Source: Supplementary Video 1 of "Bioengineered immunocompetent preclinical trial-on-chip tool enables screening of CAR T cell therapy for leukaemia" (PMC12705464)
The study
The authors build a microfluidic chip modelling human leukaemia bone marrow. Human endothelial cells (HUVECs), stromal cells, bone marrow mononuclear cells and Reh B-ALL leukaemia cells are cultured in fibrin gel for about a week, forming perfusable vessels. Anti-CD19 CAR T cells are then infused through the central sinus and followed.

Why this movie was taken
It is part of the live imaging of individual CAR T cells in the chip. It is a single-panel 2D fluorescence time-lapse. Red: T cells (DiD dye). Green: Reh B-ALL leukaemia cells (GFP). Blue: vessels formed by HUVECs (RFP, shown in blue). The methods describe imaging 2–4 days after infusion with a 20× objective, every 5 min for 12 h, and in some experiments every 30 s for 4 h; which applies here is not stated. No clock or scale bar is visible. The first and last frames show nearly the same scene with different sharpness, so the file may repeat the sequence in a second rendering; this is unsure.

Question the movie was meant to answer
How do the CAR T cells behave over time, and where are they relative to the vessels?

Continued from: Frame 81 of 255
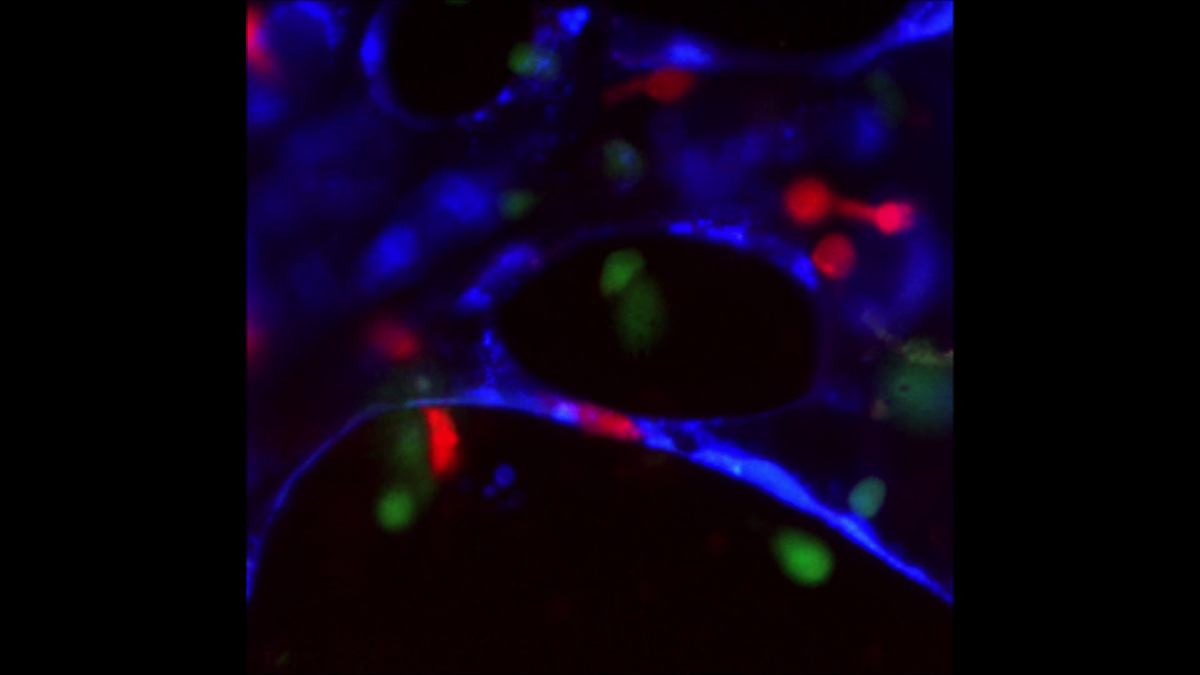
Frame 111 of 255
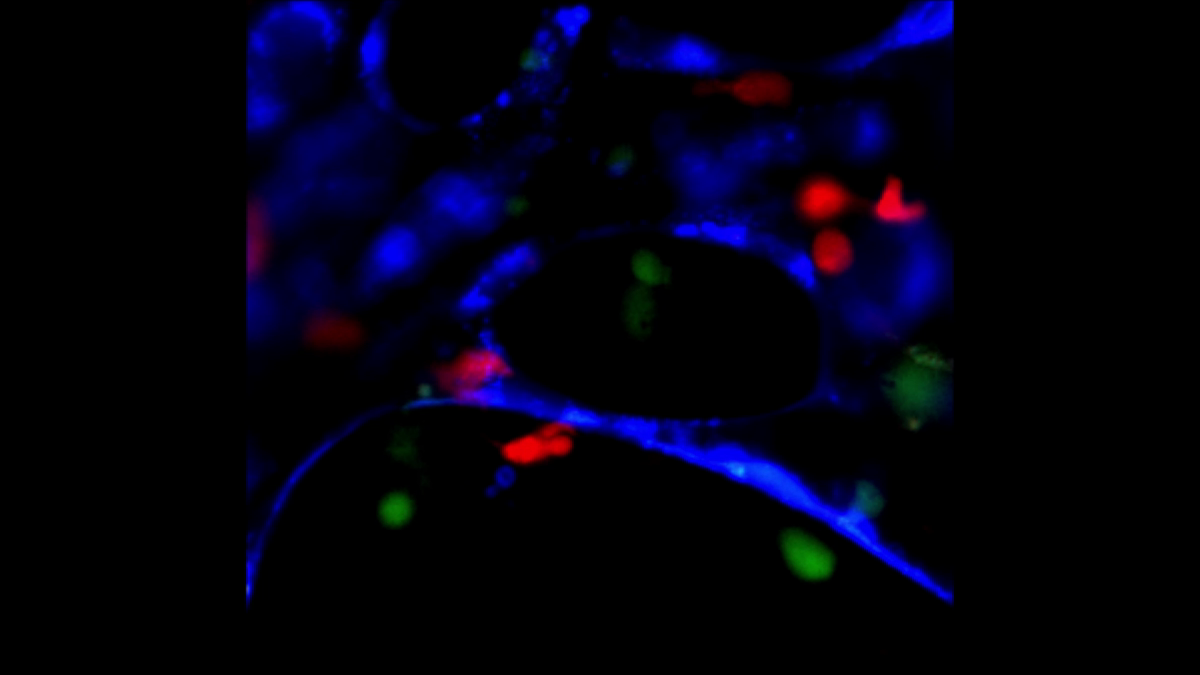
The CAR T cell inside the large vessel has let go of the wall it entered by and is crawling along the vessel, strengthening reverse transmigration. It left the leukaemia cell without arresting, so any contact was brief; the focused, round Reh cell there keeps its GFP. The T cell pulled its bulk from a trailing bulb into a leading one, then forked, one prong now touching the endothelium shared with the oval vessel. Its steady, reshaping advance suggests grip on endothelium just above or below this plane, not drift in flow.

The T cell in the shared wall threaded past a dense RFP patch as an hourglass, then spread out in the wider corner between the vessels. The endothelial strip stays intact behind it, as if the cell had followed an existing gap.

The dumbbell T cell crept forward only about a third of a bulb width, its two bulbs advancing together with the thin neck between them, then split its front. The slow progress could reflect a nucleus held up in the rear, but the rear did not lag further. The upper T cell kept tracking its endothelium, and the round T cell by the large vessel continued to move away.

The upper Reh cell in the oval lumen bent and shifted beside its neighbour, so its reshaping is real after all, with no T cell visible there.

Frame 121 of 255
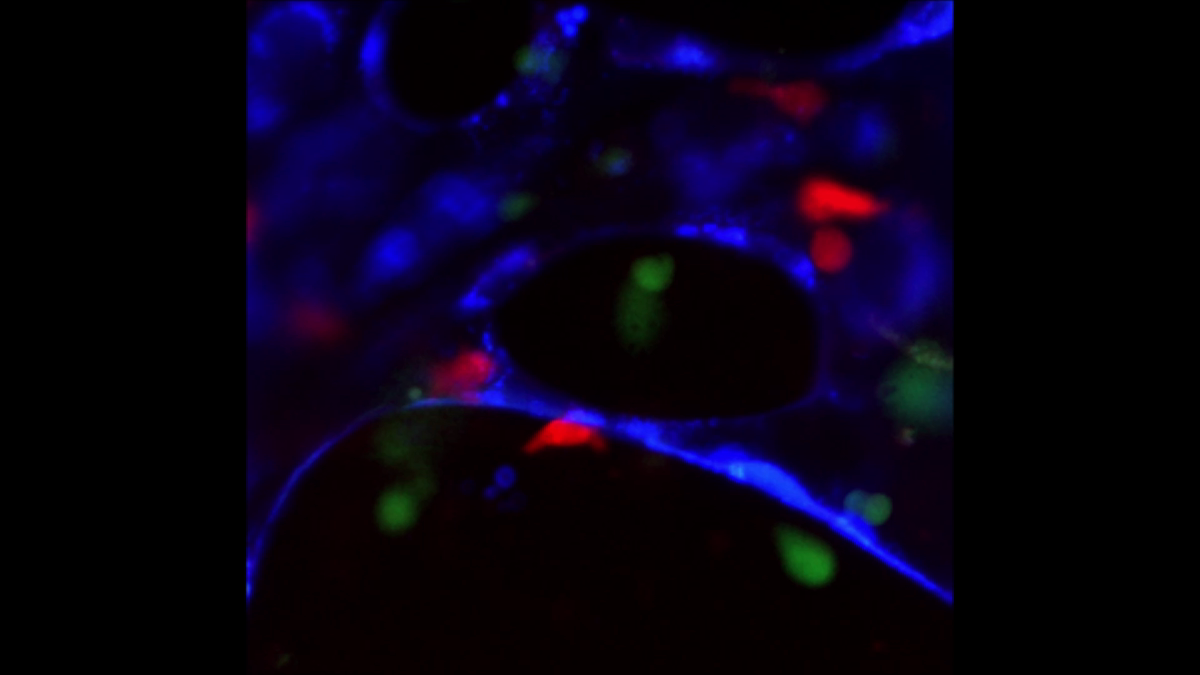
The CAR T cell inside the large vessel has stopped travelling freely and clamped onto the endothelium. The prong that touched the shared wall became the cell's anchor: the body was drawn up to it as an arch, then condensed into a broad dome with both ends turned into the lumen. This suggests adhesion, probably integrin-based, and perhaps an attempt to exit, but no DiD has passed beyond the wall.

The T cell in the corner between the vessels pushed a finger across the large vessel's endothelial line, then withdrew it. Unlike its neighbour's earlier entry, this was only a probe, if not an overlap in depth.

The dumbbell T cell also gave up: its fork folded and its front pulled back into the stationary rear bulb. I assumed it was squeezing through; instead, it probably met a gap too tight for its nucleus. The upper T cell is drifting off its endothelium into matrix.

The Reh cell outside the large vessel now shows two touching round profiles, from division, blebbing or a second cell. GFP persists, so death is not shown.

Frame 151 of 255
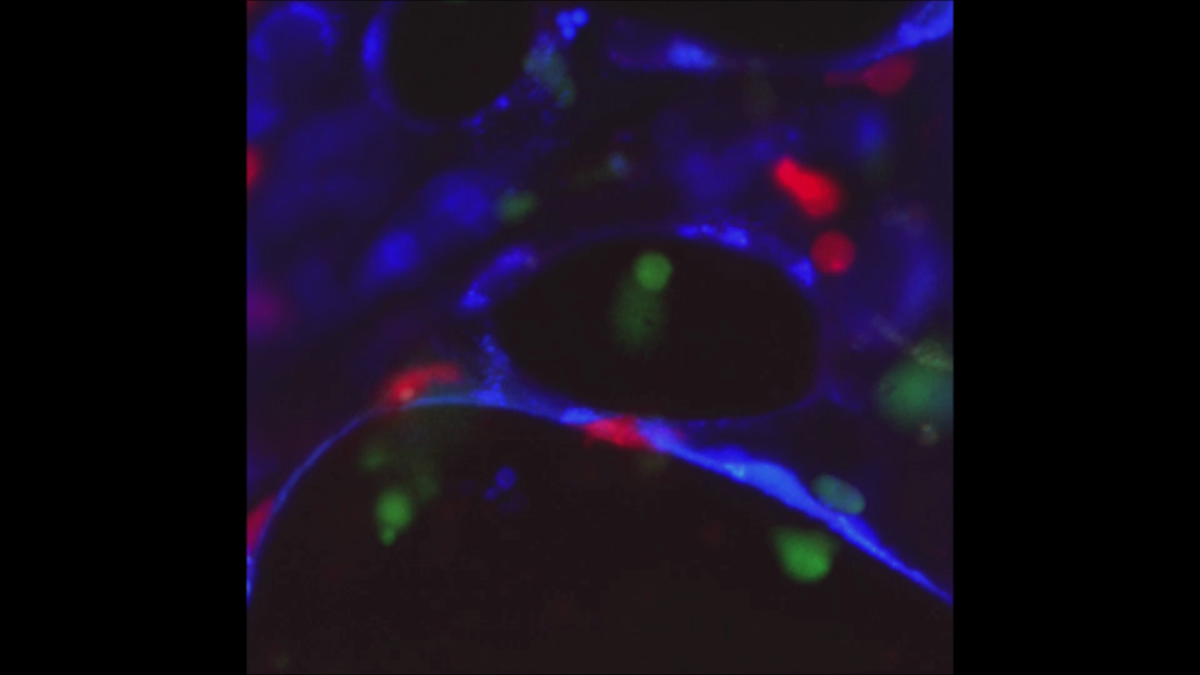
The CAR T cell that re-entered the large vessel is now leaving its lumen through the shared wall, so its clamping was the start of an exit. A thin process first slipped between two dense endothelial segments. The body then flowed in after it as the lumen-side dome shrank to a ragged remnant, and most of the DiD now fills that gap, with the oval lumen still free of it. This order suits diapedesis, probably actin pushing ahead and myosin squeezing the rear, but passage at another depth and the final exit remain unsettled.

A leukaemia cell appears to be crossing too. At the upper-left vessel, the straddling Reh cell's GFP has shifted outward through the endothelial RFP into a tapered lobe, leaving little on the lumen side. In other work, Reh cells cross HUVEC layers toward CXCL12 (PMC6756064); whether any such cue acts here is unknown.

The corner T cell poked across the large vessel's endothelial line again, withdrew, then bent along its outer face. The former dumbbell T cell rounded, then extended a new front the opposite way, as if repolarising after a blocked path.

The paired Reh profiles outside the large vessel merged into one elongated cell, making division unlikely, and it moved most of a diameter along the wall. A Reh cell within the large vessel grew a small bud while keeping its GFP, a bleb or protrusion but not proof of death.

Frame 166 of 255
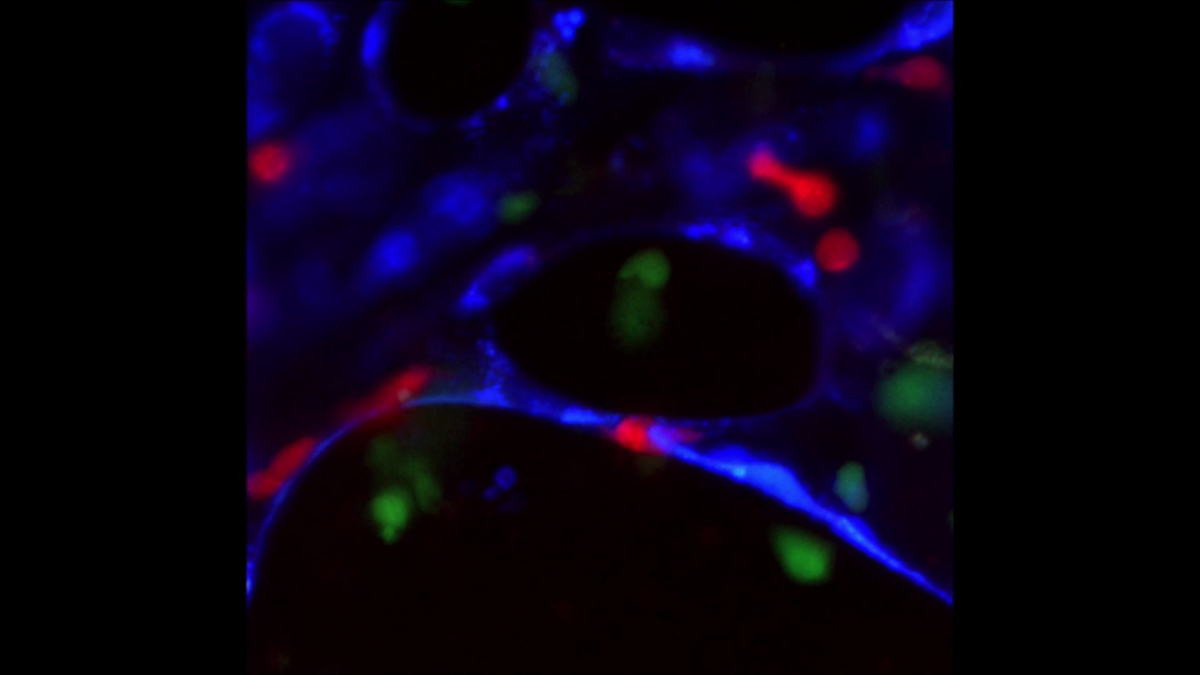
The CAR T cell leaving the large vessel is now nearly through the wall, strengthening the case for diapedesis. Its ragged lumen-side remnant was drawn in and rounded up within the gap, while a thin DiD-positive process emerged beyond the next endothelial segment, in the strip between the vessels. A bulky rear behind a narrow front suggests the nucleus passes last. The oval lumen stays free of DiD, so the cell is probably heading into the interstitial strip rather than crossing to the other vessel.

The Reh cell at the upper-left vessel has lost its last visible part on the lumen side. Its GFP now lies within and beyond the endothelial RFP, which supports outward crossing in this plane.

The corner T cell straightened and slid along the large vessel's outer face, where a second elongated T cell has come into view, so this surface probably guides crawling. The former dumbbell T cell kept its new direction, but its front narrowed into a neck and bulb while its rear lagged, again fitting nuclear hindrance.

The Reh cell outside the large vessel turned upright off the wall, and the upper one in the oval lumen grew a late side lobe. The budded Reh cell keeps its GFP; no killing is evident.

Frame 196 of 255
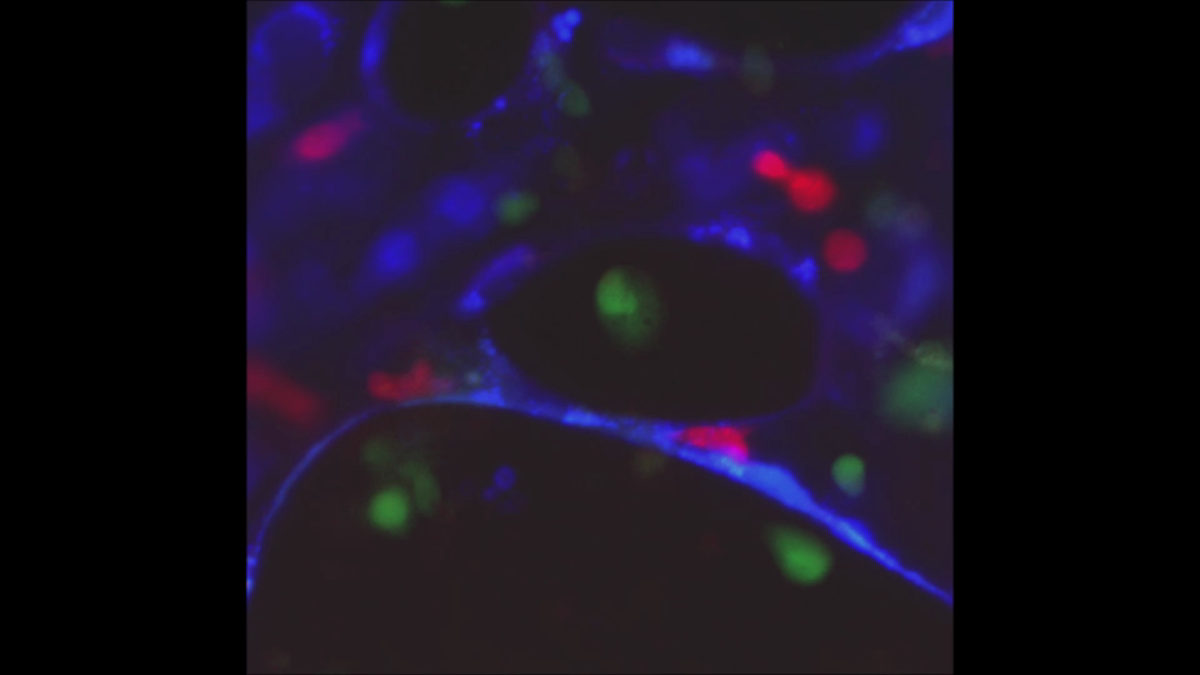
The CAR T cell in the shared wall has completed its exit from the large vessel, giving a full in-and-out passage in this plane. Its bulky rear sat in the gap for most of the interval while the front lengthened, then came through quickly. All visible DiD now lies in the interstitial strip, and RFP is continuous where the cell had been. A long hold and sudden release suggest the nucleus was limiting, as nuclear stiffness is for many cell types in artificial constrictions (PMC11894099), and the endothelium probably resealed behind it.

On the large vessel's outer face, the incoming T cell crawled up to the corner while the other backed away and blurred, so they apparently passed at different depths. This surface guides movement both ways, though identities could have swapped. The former dumbbell T cell stays necked and stalled. Another T cell lengthened and moved toward the upper-left vessel, and the upper T cell followed its endothelium out of view.

The Reh cell that crossed the upper-left vessel's wall is drawing its body into an outer lobe in the matrix, a narrower part still within the RFP. The budded Reh cell retracted its bud and rounded up, favouring a reversible protrusion over death. The upper oval-lumen Reh cell folded down over its neighbour.

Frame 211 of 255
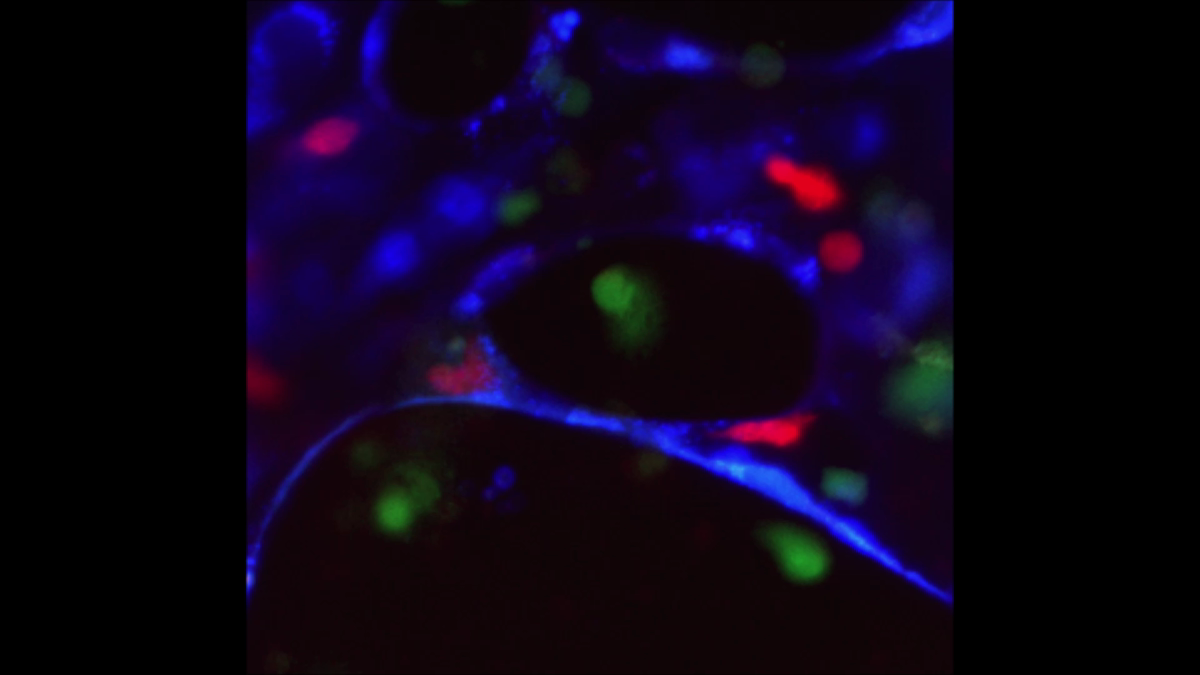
The CAR T cell that left the large vessel has freed its lower edge from the endothelium and now crawls along the oval vessel's outer face. Its front sharpens along this wall while its rear narrows and follows, and a dark gap opens between the cell and the large vessel's wall. This supports a completed exit, with the strip probably guiding migration. The cell has moved closer to the Reh cell outside the large vessel, but without visible contact.

The corner T cell first straightened into a smooth bar sliding inward, then bunched against the endothelium where the vessels meet, perhaps probing a tight space; no DiD enters either lumen. The former dumbbell T cell held its neck until the final step, when its front drew back and the neck thickened, suggesting a second abandoned passage. The upper-left T cell shortened its extension toward the vessel.

The nearby Reh cell broadened and now overlaps hazy RFP, so its dimmer GFP may reflect depth rather than damage. The lumenal Reh cells changed little.

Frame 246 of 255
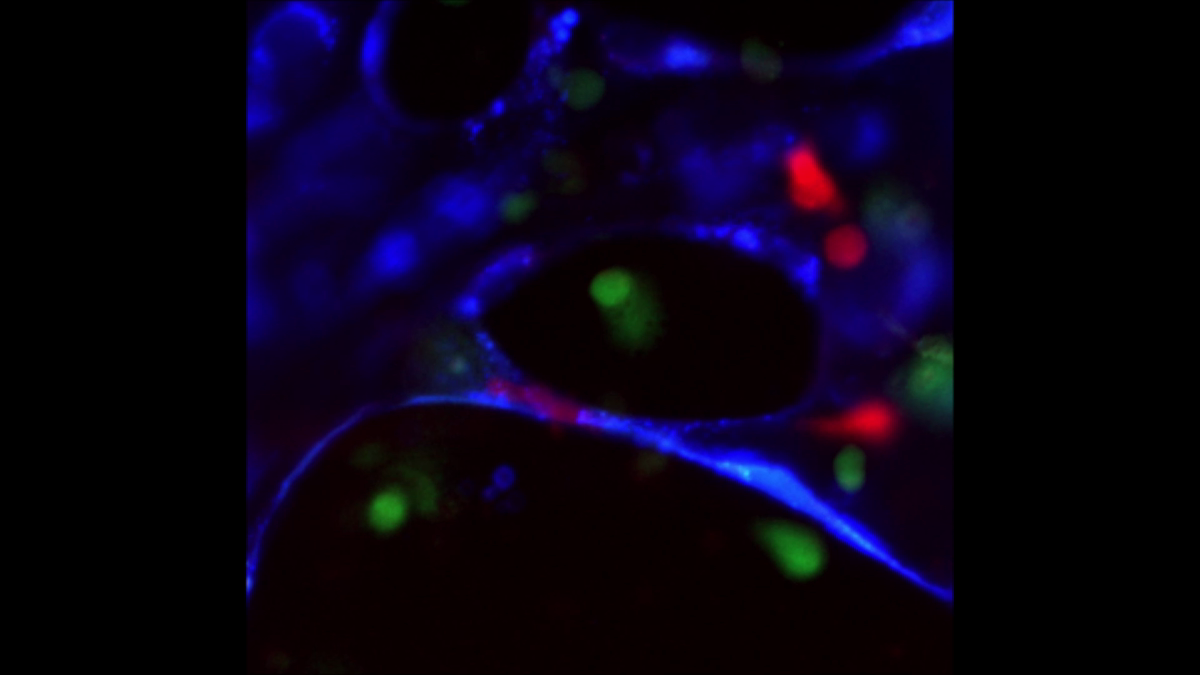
The CAR T cell that left the large vessel is now leaving the interstitial strip too, apparently choosing its path by competing fronts. It crawled outward with a narrow tail behind, then forked: one lobe followed the oval vessel's wall, the other dipped toward the nearby Reh cell. The lower lobe briefly dominated and came within about a tenth of that cell's diameter, probably touching it, before the front swung up and carried the T cell past into wider matrix. The closest approach lasted one or two time points without arrest, so this looks like sampling. That Reh cell, upright at the approach, kept its GFP and ended upright and sharper, supporting my view that its dimness reflected depth, not damage.

The corner T cell stayed bunched, then flattened and threaded into the shared strip, stretching thinly over endothelial RFP. In the latest time point it pushes a thin DiD-positive finger across the large vessel's endothelial line, another probe or start of entry.

The former dumbbell T cell lost its neck and turned a broader front upward, supporting an abandoned passage. The upper-left T cell crawled out of view. The Reh cell that crossed the upper-left vessel's wall rounded up in the matrix, leaving only a small remnant toward the endothelium. In the oval lumen, the upper Reh cell drew in its fold and rounded up, GFP intact.

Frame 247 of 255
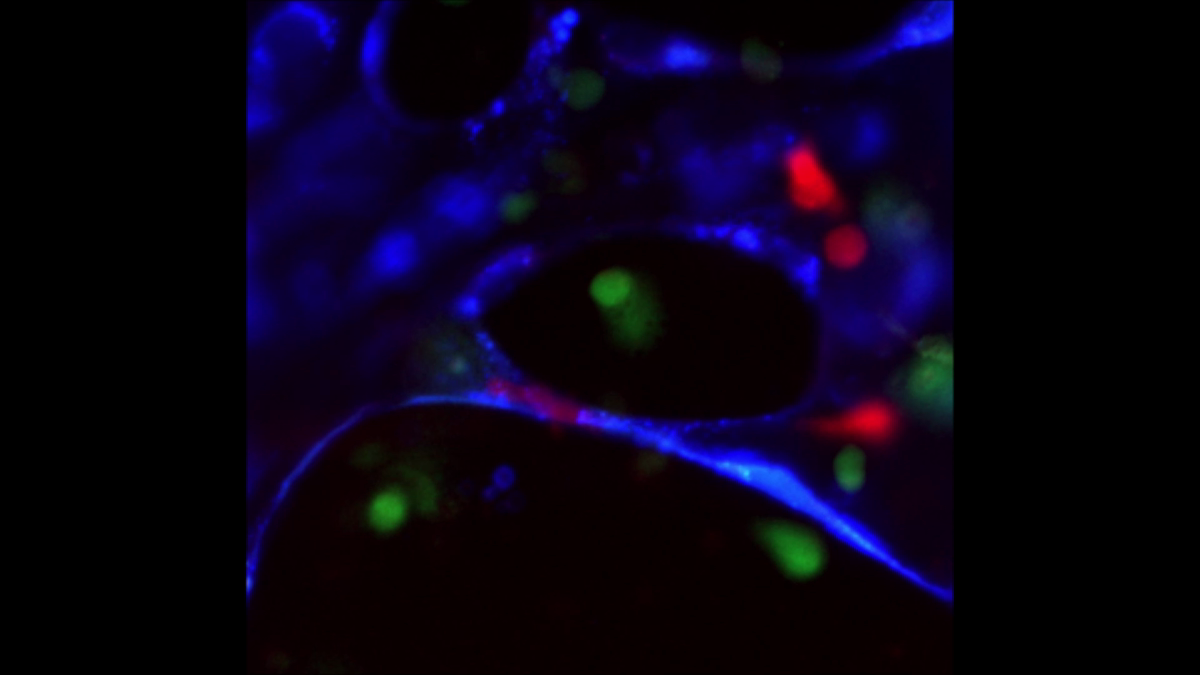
The system did not visibly change over this single frame: the CAR T cells, leukaemia cells and endothelium keep the same positions and outlines. Because even the T cells that had been crawling are unchanged, this is probably the same time point shown twice, so it should not be read as T cells arresting or forming a stable synapse.

The T cell threaded into the shared wall still lies thinly along the endothelial RFP with its fine finger across the large vessel's line, so whether it will enter, or was only probing while it slides along the strip, remains open. The T cell that left the large vessel keeps its broad front and narrow tail, still polarised for crawling past the nearby Reh cell, and the Reh cells retain their GFP.

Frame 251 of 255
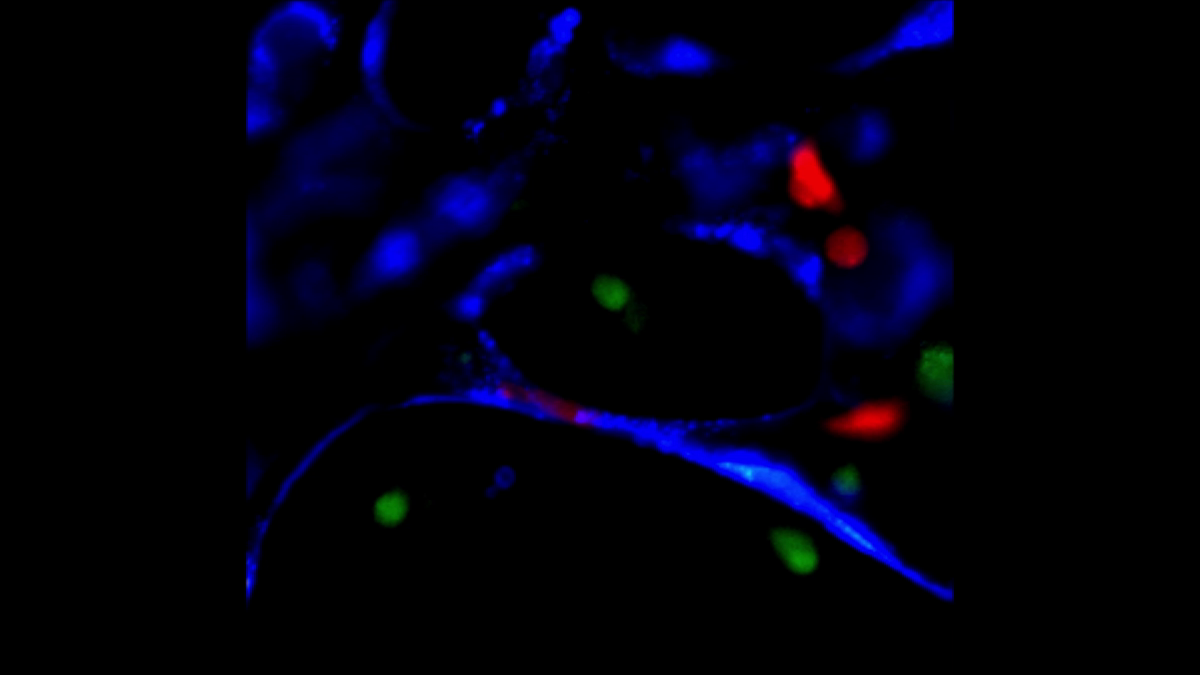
The T cell threaded into the shared wall has slid further along the strip, its trailing and leading ends both moving on and its body staying thin over endothelial RFP. The finger it had pushed across the large vessel's line is gone, so that was probably a brief probe rather than an entry, although the harsher image processing now in force would also hide a faint process.

The CAR T cell that left the large vessel hardly advanced, by far less than a cell length, but its rounded front narrowed and lengthened into a slimmer spindle. Most of the apparent loss of its tail comes from the processing change, so I do not read it as rear retraction. It remains polarised outward, past the nearby leukaemia cell.

That Reh cell looks smaller and rounder and sits nearer the vessel wall, with RFP overlapping its lower part. Its GFP is dimmer, but the fainter Reh cells disappeared along with the haze, and it could have tilted in depth, so injury after the T cell's passage cannot be inferred. The former dumbbell T cell and its round neighbour barely moved.

